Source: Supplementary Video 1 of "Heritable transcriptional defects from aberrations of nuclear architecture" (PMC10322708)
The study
The authors make cultured human RPE-1 cells (non-cancer retinal pigment epithelium, telomerase-immortalized) mis-segregate chromosomes, so that some form micronuclei (MN: small separate nuclei holding a chromosome or fragment). They film the cells, then isolate chosen family members for single-cell RNA sequencing, and ask how being in a micronucleus affects a chromosome's gene expression.

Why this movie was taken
It is an example of the imaging part of that film-then-sequence method. Micronuclei are generally induced by TP53 siRNA, a nocodazole mitotic block, shake-off and release. GFP-H2B marks chromatin; RFP-NLS is a soluble nuclear protein used to report whether a nuclear envelope is intact. Left panel: merge (GFP green, RFP red, overlap yellow). Middle: GFP-H2B alone; right: RFP-NLS alone, both in inverted grey (dark = signal). Labels name family members: MN cell, MN sister, daughters (of the MN cell), niece (daughter of the sister). Wide-field, 20x objective; frames generally 15 min apart; printed clock from 15 to 2415 min. Scale bar 100 µm.

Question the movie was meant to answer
What happens over time to the micronucleus, its envelope and its chromosome, and to the labelled cells?

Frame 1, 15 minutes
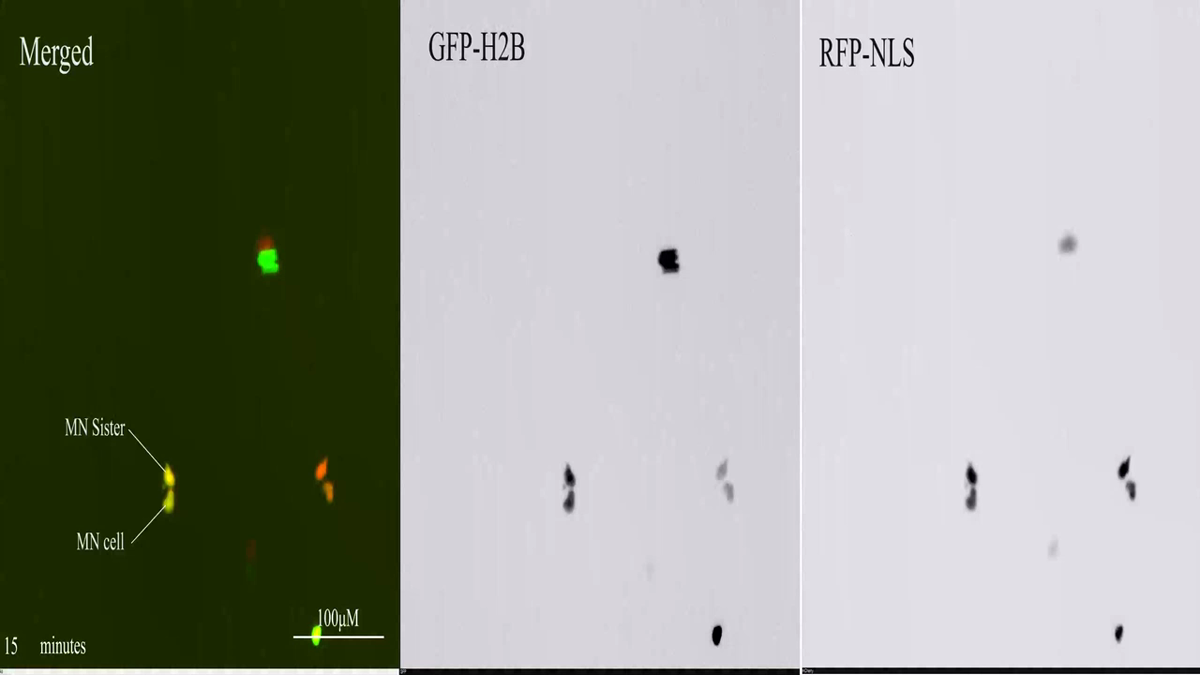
These RPE-1 cells have just come through a division in which, in some, a chromosome probably failed to join the main mass. Normally the two chromosome sets gather into compact masses, and each is wrapped in one envelope whose pores import NLS-bearing proteins. A straggling chromosome can get its own envelope, forming a micronucleus. From other work, such envelopes are often fragile and import poorly, and their DNA may be damaged or transcribed weakly. H2B shows where the chromatin is, and RFP-NLS shows whether a compartment is sealed and importing. With TP53 depleted, the cells would be less likely to arrest after mis-segregation, so the chromosome can be followed into daughters.

The MN cell and its sister lie almost touching, with small nuclei, as expected soon after mitosis. Both concentrate RFP-NLS over their H2B, so their main envelopes have re-formed and are importing. A faint H2B speck beside the junction between them could be the micronucleus, but at this resolution neither its owner nor its RFP-NLS content is clear. A neighbouring pair also holds RFP-NLS, with less H2B, probably differing reporter expression. Another cell has very dense H2B with weak, displaced RFP-NLS, so it lacks normal nuclear retention; it could be mitotic or dying.

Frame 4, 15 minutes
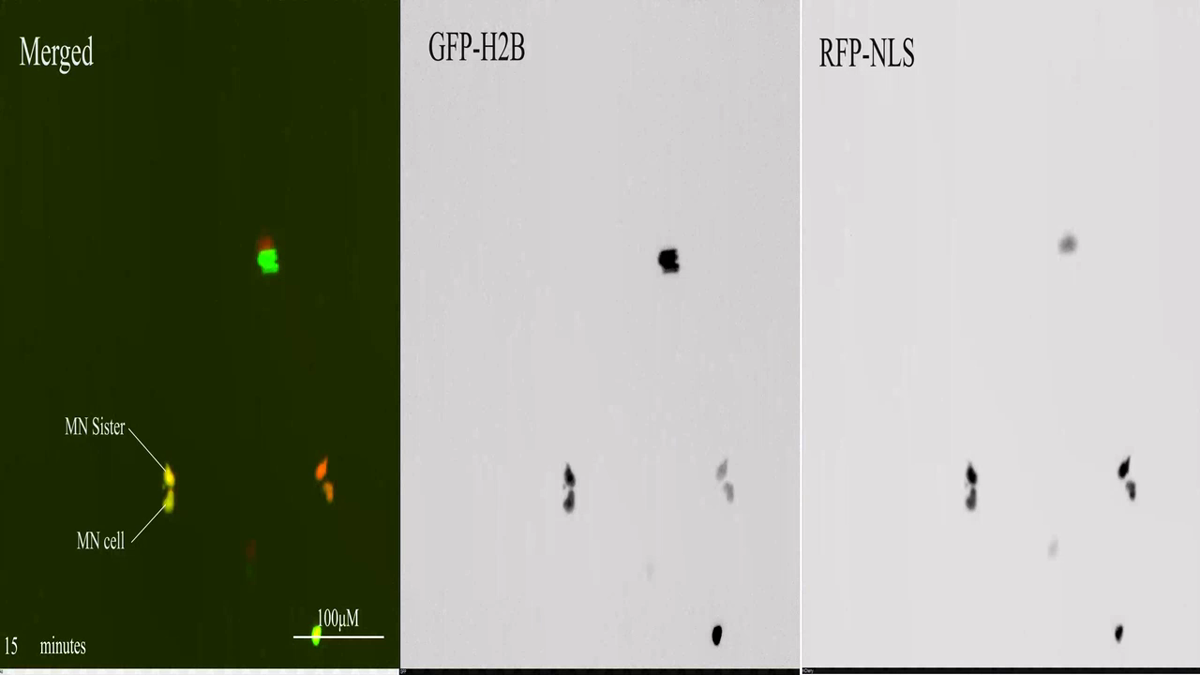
The cells have not visibly changed: the clock still reads 15 minutes, so this is the same moment held on screen, and no biological time has passed. The MN cell and its sister still lie end to end with RFP-NLS concentrated over their H2B, and the faint H2B speck beside their junction is still there. Because this is a repeat of one time point, its persistence does not show that the speck is a stable micronucleus or that any envelope has stayed sealed. The dense-H2B cell, likewise, cannot yet be judged mitotic or dying. Later time points should help: a mitotic cell would be expected to separate its chromatin and regain nuclear RFP-NLS, whereas a dying one would probably stay condensed or fragment.

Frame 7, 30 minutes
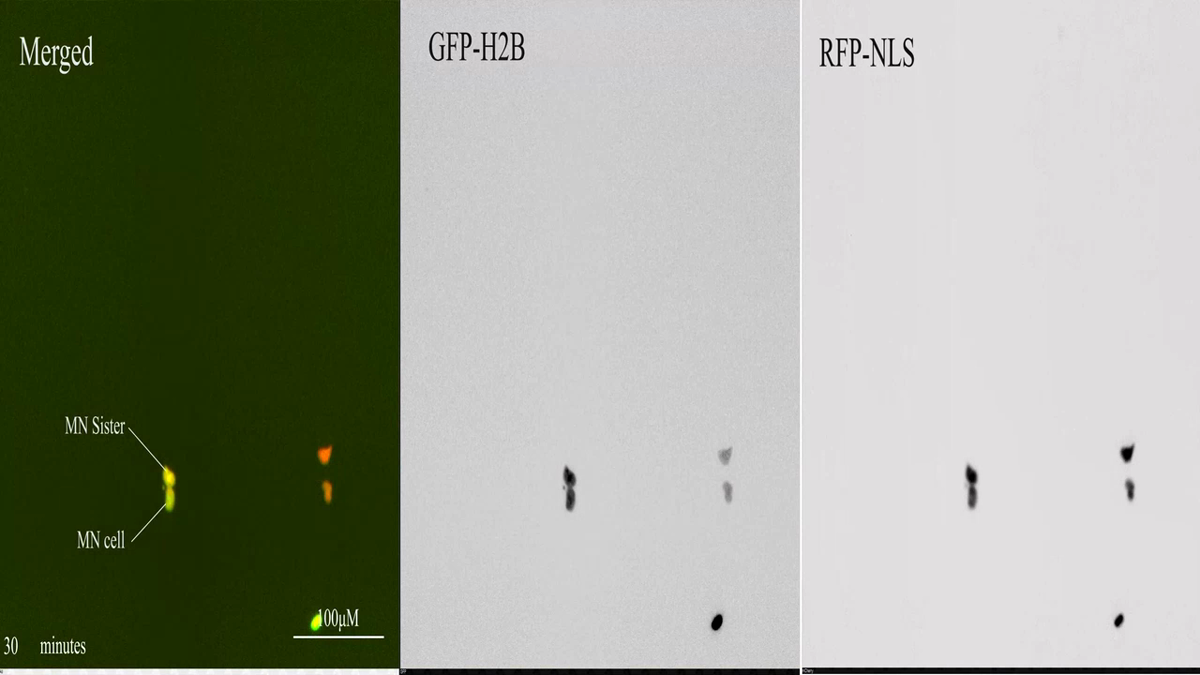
The MN cell and its sister are still in early G1, and both main nuclei keep RFP-NLS concentrated over their H2B. Across this real 15-minute interval, their main envelopes have therefore stayed sealed enough to retain it. The nuclei remain end to end and small, so neither cell has clearly moved away. The H2B speck still appears beside their junction, which makes a chance floating particle less likely, but its owner and RFP-NLS content remain unresolved.

The neighbouring pair has drawn further apart, and one nucleus has changed shape. These are probably daughters re-spreading and crawling apart after division, with the cytoskeleton deforming the nucleus.

The dense-H2B cell has gone from the field, as has the faint object low in the field. Abrupt loss suggests poorly attached cells or dead material drifting away, though a loose mitotic cell could also detach. Its offset RFP-NLS, which I read as poor nuclear retention, may simply reflect movement between the two exposures.

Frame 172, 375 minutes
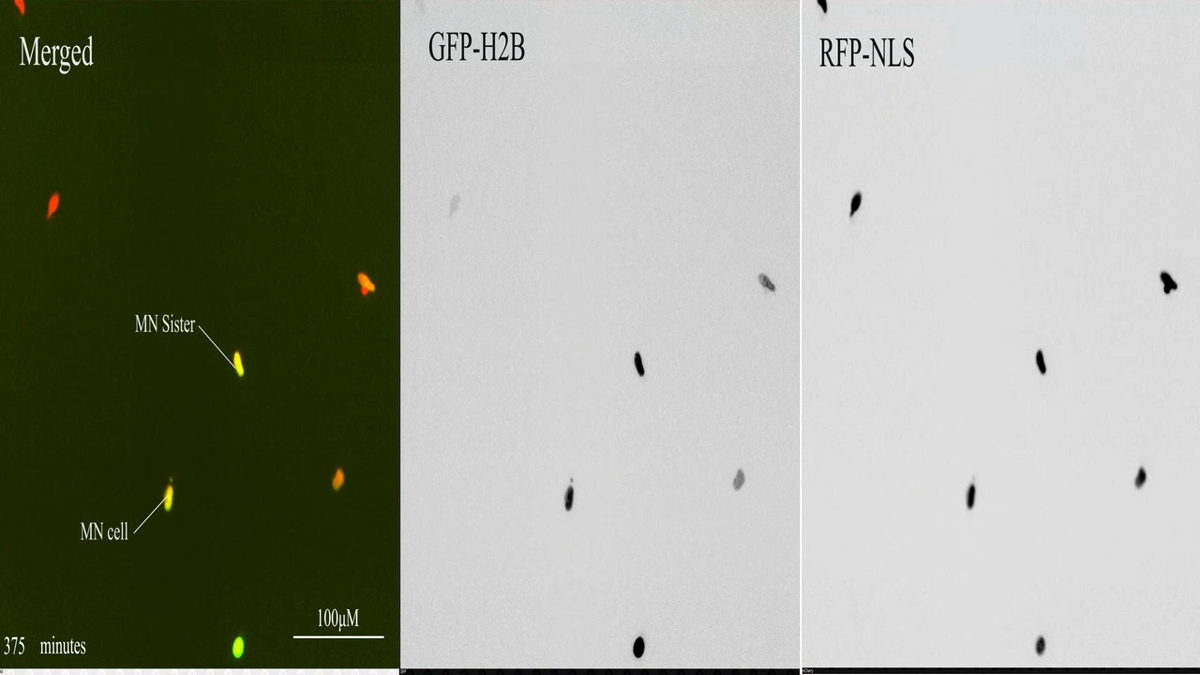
The MN cell and its sister have re-spread and migrated apart without dividing, and the H2B speck belongs to the MN cell. By about 60-75 minutes it sits on the sister-facing tip of the MN cell's nucleus and moves off with it, as expected if a chromosome lagged between the separating sets. The two nuclei are still within 30 µm at 90 minutes, then separate to about 95 µm by 195 minutes and change less afterwards. That burst probably reflects release of the post-mitotic connection plus recovered crawling. Both nuclei elongate, probably under cytoskeletal tension, and their RFP-NLS strengthens slightly, which suggests continued import through intact main envelopes.

From about 285 minutes, whenever the speck stands clear of the nucleus, a weak RFP-NLS spot lies over it and moves with it, including at 375 minutes, while the surrounding cytoplasm shows almost none. The micronucleus has therefore probably been sealed and is importing, though far more dimly than the main nucleus. Its tiny volume and perhaps few pores could both explain that.

The H2B-bright cell low in the field crawls with a smooth, RFP-NLS-containing nucleus, so it is probably a healthy interphase cell.

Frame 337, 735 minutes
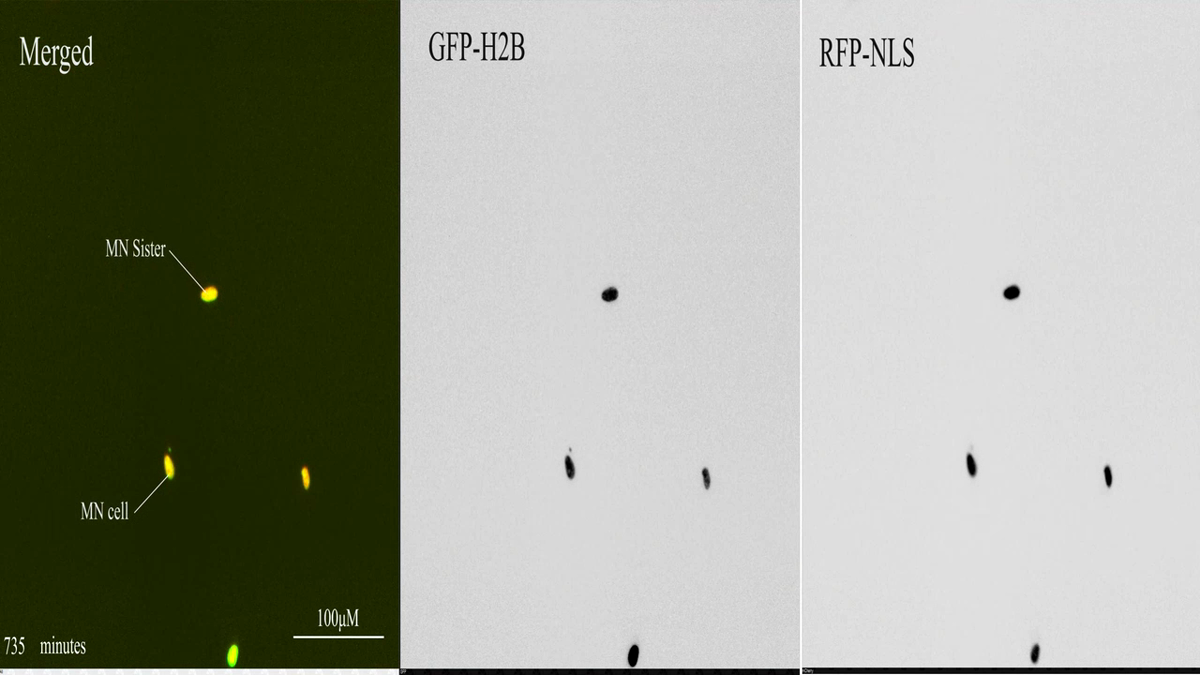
Neither the MN cell nor its sister has divided: about 12 hours after mitosis both remain in interphase, with RFP-NLS held in their main nuclei. That fits G1 or early S phase, since RPE-1 cycles usually last around 20 hours or more, but H2B cannot reveal replication.

The micronucleus stays beside the MN cell's nucleus, sliding from the sister-facing tip to the flank around 500-570 minutes, where it is hard to resolve, and standing clear of the tip again from 585 to 720 minutes. Each time it is clear, a weak RFP-NLS spot lies over the H2B speck and shifts with it, well above the cytoplasm around it. So the micronucleus has neither rejoined the nucleus nor been cleared, and its envelope is probably still sealed and importing weakly.

The sister first comes slightly closer, to about 95 µm at 615 minutes, then crawls off to about 120 µm. Its nucleus stays elongated and turns crosswise to the earlier axis; the field is displayed stretched about 1.7-fold, which makes a crosswise oval look round. Several neighbours leave near the field edges, and the low H2B-bright cell goes out and comes back. Labelled debris drifts through around 555-615 minutes; its mismatched positions in the two signals support movement between exposures.

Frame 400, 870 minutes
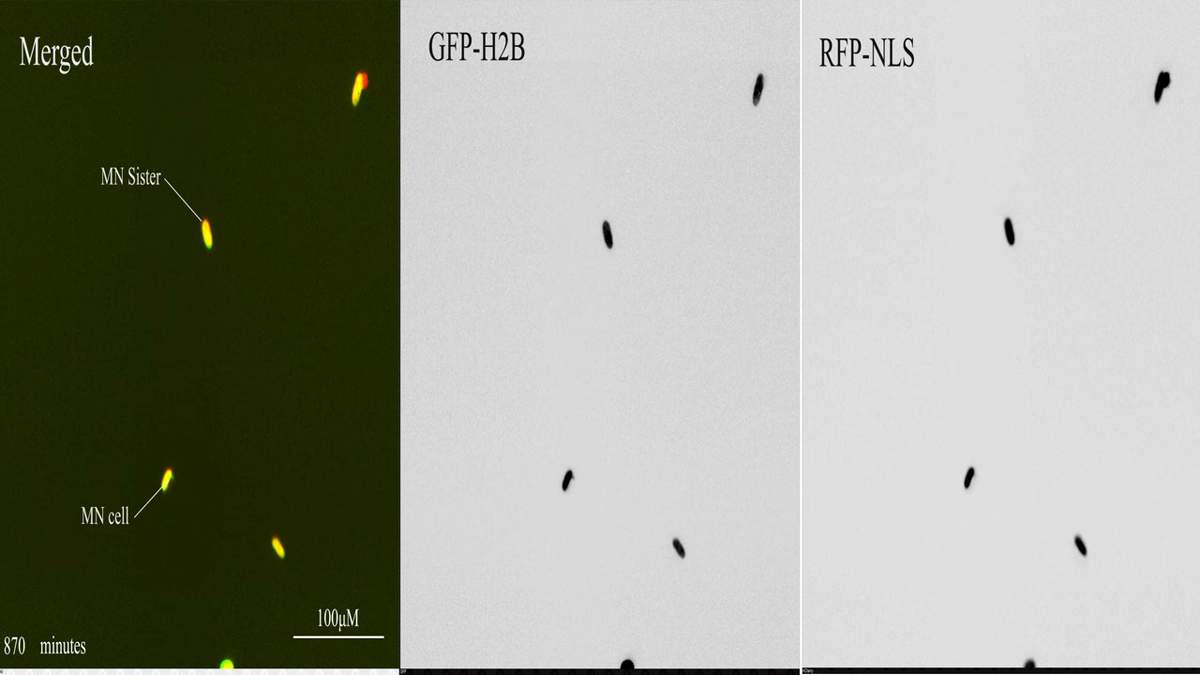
The MN cell and its sister remain undivided in interphase, and both main nuclei still retain RFP-NLS. The micronucleus moves down onto the flank of the MN cell's nucleus. It stands clear of the flank at about 840-855 minutes, where a faint RFP-NLS spot still accompanies the H2B speck. By 870 minutes it is pressed against the nucleus as an H2B bump near the sister-facing end. Nuclear glare then hides any RFP-NLS of its own, and contact does not show that it has fused. The envelope therefore probably still holds, importing weakly.

The sister crawls further from the MN cell, mostly between 780 and 825 minutes, and the gap widens from about 120 to 165 µm. Its nucleus stays elongated but swings back from its crosswise orientation.

A newcomer carries an RFP-NLS-rich, H2B-poor lobe. Lasting for many frames, this is not an exposure artefact, but it slides from one end of the nucleus to the other between 825 and 840 minutes, favouring a cytoplasmic aggregate or attached debris over a fixed nuclear bleb, unless the nucleus turned. The neighbour beside the MN cell makes a directed run of roughly 60 µm in about 45 minutes, a fast but continuous crawl.

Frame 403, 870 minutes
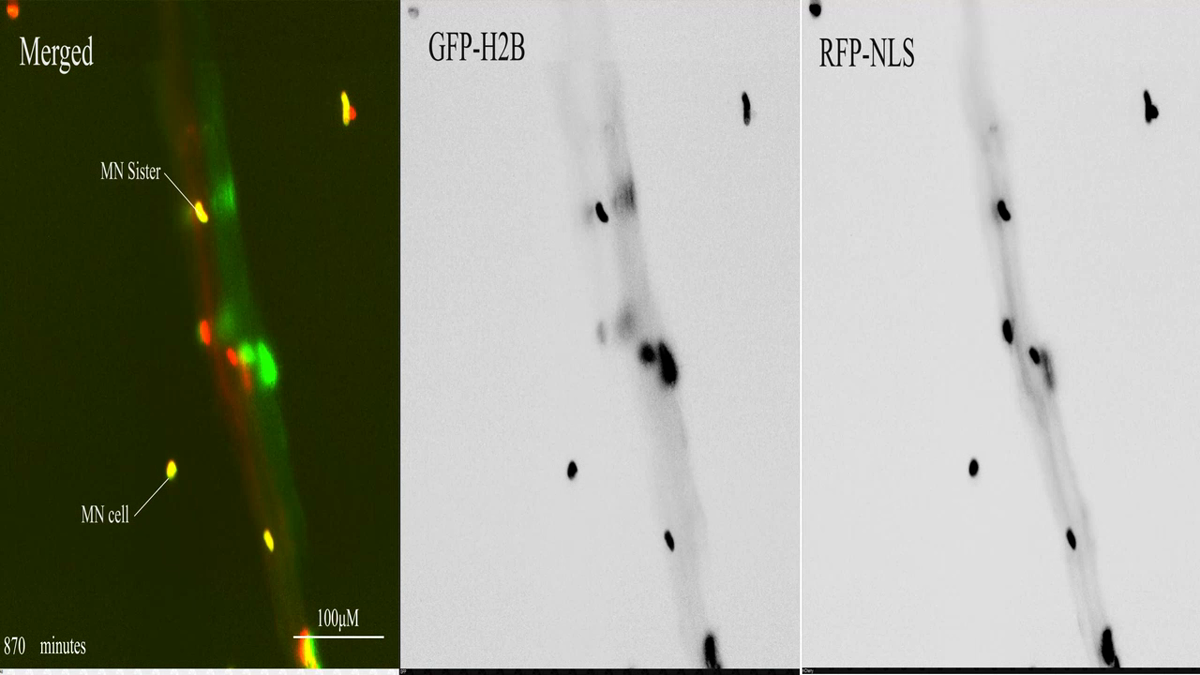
Neither the MN cell nor its sister has divided, and both main nuclei keep RFP-NLS over their H2B, so both envelopes still hold. The clock repeats 870 minutes, but cells have moved about 8-20 µm in different directions, so time has passed, probably one 15-minute step. The gap between sister and MN cell barely changes, and the sister's nucleus bends. The MN cell's nucleus becomes shorter and almost round, and its H2B bump is reduced to a slight point on the flank; the micronucleus probably lies against, over or under the nucleus, though this cannot prove rejoining or loss.

A long, blurred strand now crosses the field, probably drifting fibre or debris carrying labelled dead material. Its two signals are offset, which fits movement between exposures, so separated H2B and RFP-NLS there say nothing about rupture. One RFP-rich, H2B-poor body between the labelled cells has matching positions in both signals, so could be a nucleus, but its sudden arrival is too fast for ordinary crawling.

The newcomer's RFP-NLS lobe now sits at its nucleus's side, further weakening a fixed bleb.

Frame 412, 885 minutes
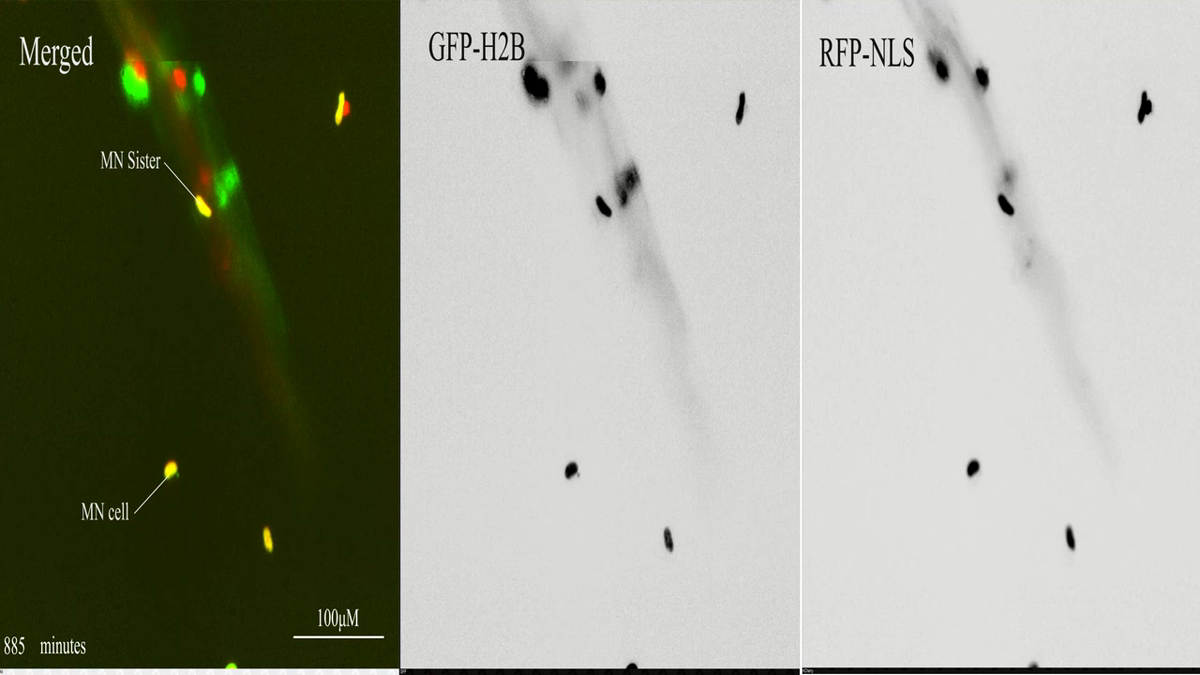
Neither the MN cell nor its sister has divided, and both main nuclei keep RFP-NLS over their H2B, so their envelopes remain sealed about 14 hours after mitosis. The sister stays nearly in place while the long strand swings past it, and the MN cell and its nearest neighbour also hold position. These are therefore probably well-spread, adherent cells, whereas the strand's bodies are loose cargo swept along in the medium.

The RFP-rich, H2B-poor body that I thought could be a nucleus has left its place as the strand shifted, so it was more likely part of the drifting material than a crawling cell.

The micronucleus still cannot be followed confidently: the MN cell's H2B has a tiny nub on the side away from its sister, without a clear RFP-NLS match. It could be the micronucleus sliding around the nucleus, but one frame cannot establish that. The newcomer's RFP-NLS lobe keeps its lateral position, so it is still attached to that cell.

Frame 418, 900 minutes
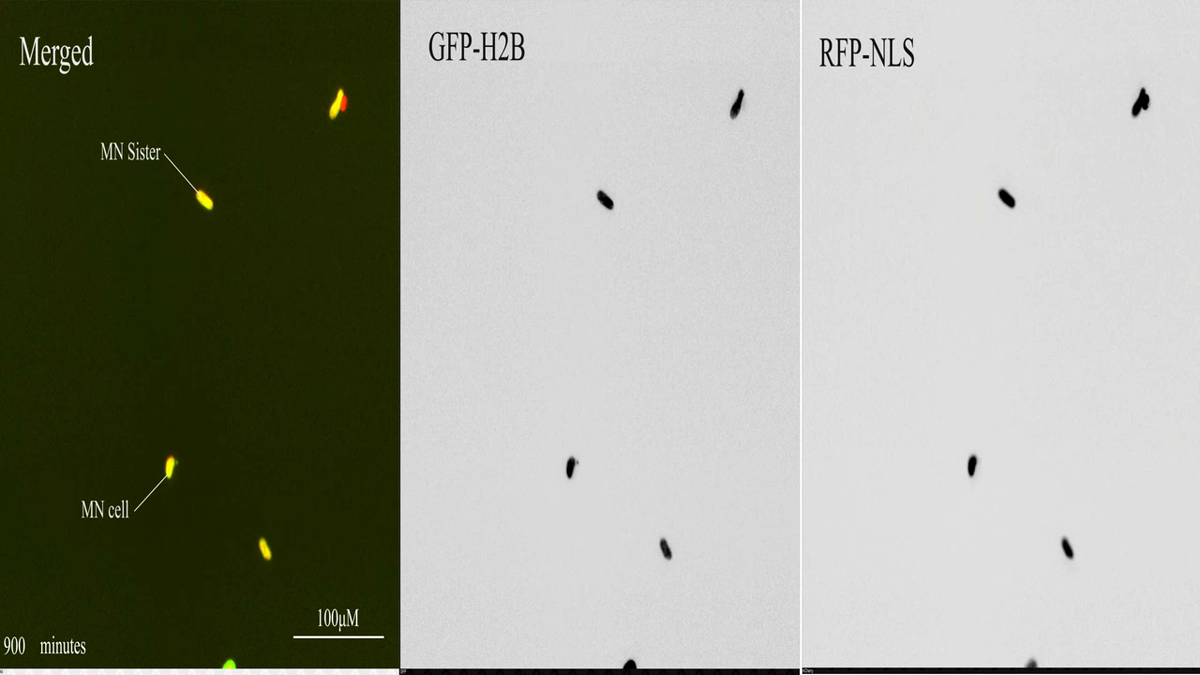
The micronucleus has probably persisted outside the MN cell's main nucleus. As that nucleus swings by about 45 degrees, a small H2B speck shows at its side, toward the sister-facing end. At 885 minutes the nub lay on the side away from the sister, so the turn of the nucleus can account for most of the apparent move, with the micronucleus carried round at the same end. This supports the idea that it was pressed against the nucleus rather than reincorporated. No separate RFP-NLS spot is visible here, but the speck touches the bright nucleus, and a spot was seen when it stood clear shortly before, so rupture cannot be inferred from this frame.

The strand and its bodies have cleared within one interval, while the sister stays almost in place. This strengthens the reading of loose material above adherent cells. Both labelled cells remain in interphase with RFP-NLS retained in their main nuclei. The newcomer's RFP-NLS lobe remains attached at its nucleus's side.

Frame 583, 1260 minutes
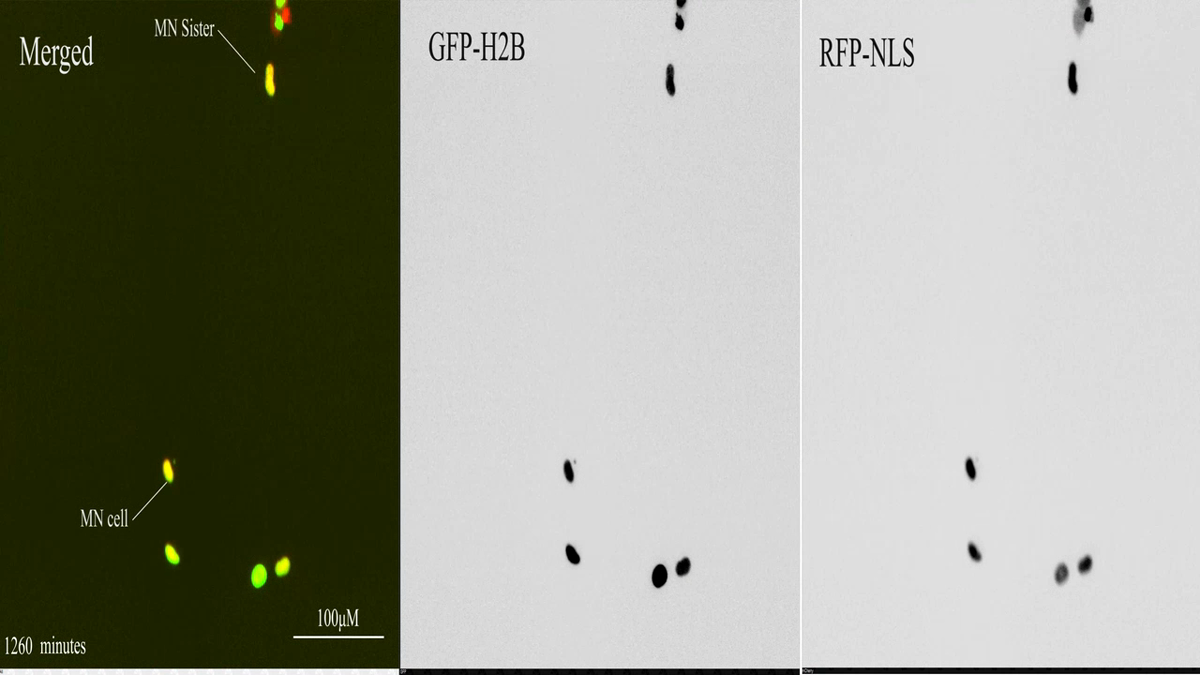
Both labelled cells remain undivided about 21 hours after mitosis, with RFP-NLS held in their main nuclei. From RPE-1 timing they could be in S or G2, but H2B intensity cannot establish this. The MN cell's H2B speck, mostly held against the flank through the interval, now sits just clear of the nucleus near the sister-facing end. A weak RFP-NLS spot lies over it, as it did when the speck stood clear at 915 minutes. This strengthens the view that the chromatin was neither reincorporated nor cleared, and suggests that the micronucleus is still sealed, though importing far less brightly than the main nucleus.

The sister crawls roughly 100 µm further away while the MN cell barely shifts, so they differ in motility; one pair cannot attribute that to the micronucleus.

The newcomer has probably just divided: by 1260 minutes two compact H2B masses lie at the field edge, with RFP-NLS spread diffusely beside them, as expected after envelope breakdown. A concentrated RFP-NLS spot persists beside the chromatin, which would favour a cytoplasmic aggregate. H2B-rich cells also crawl in below the MN cell.

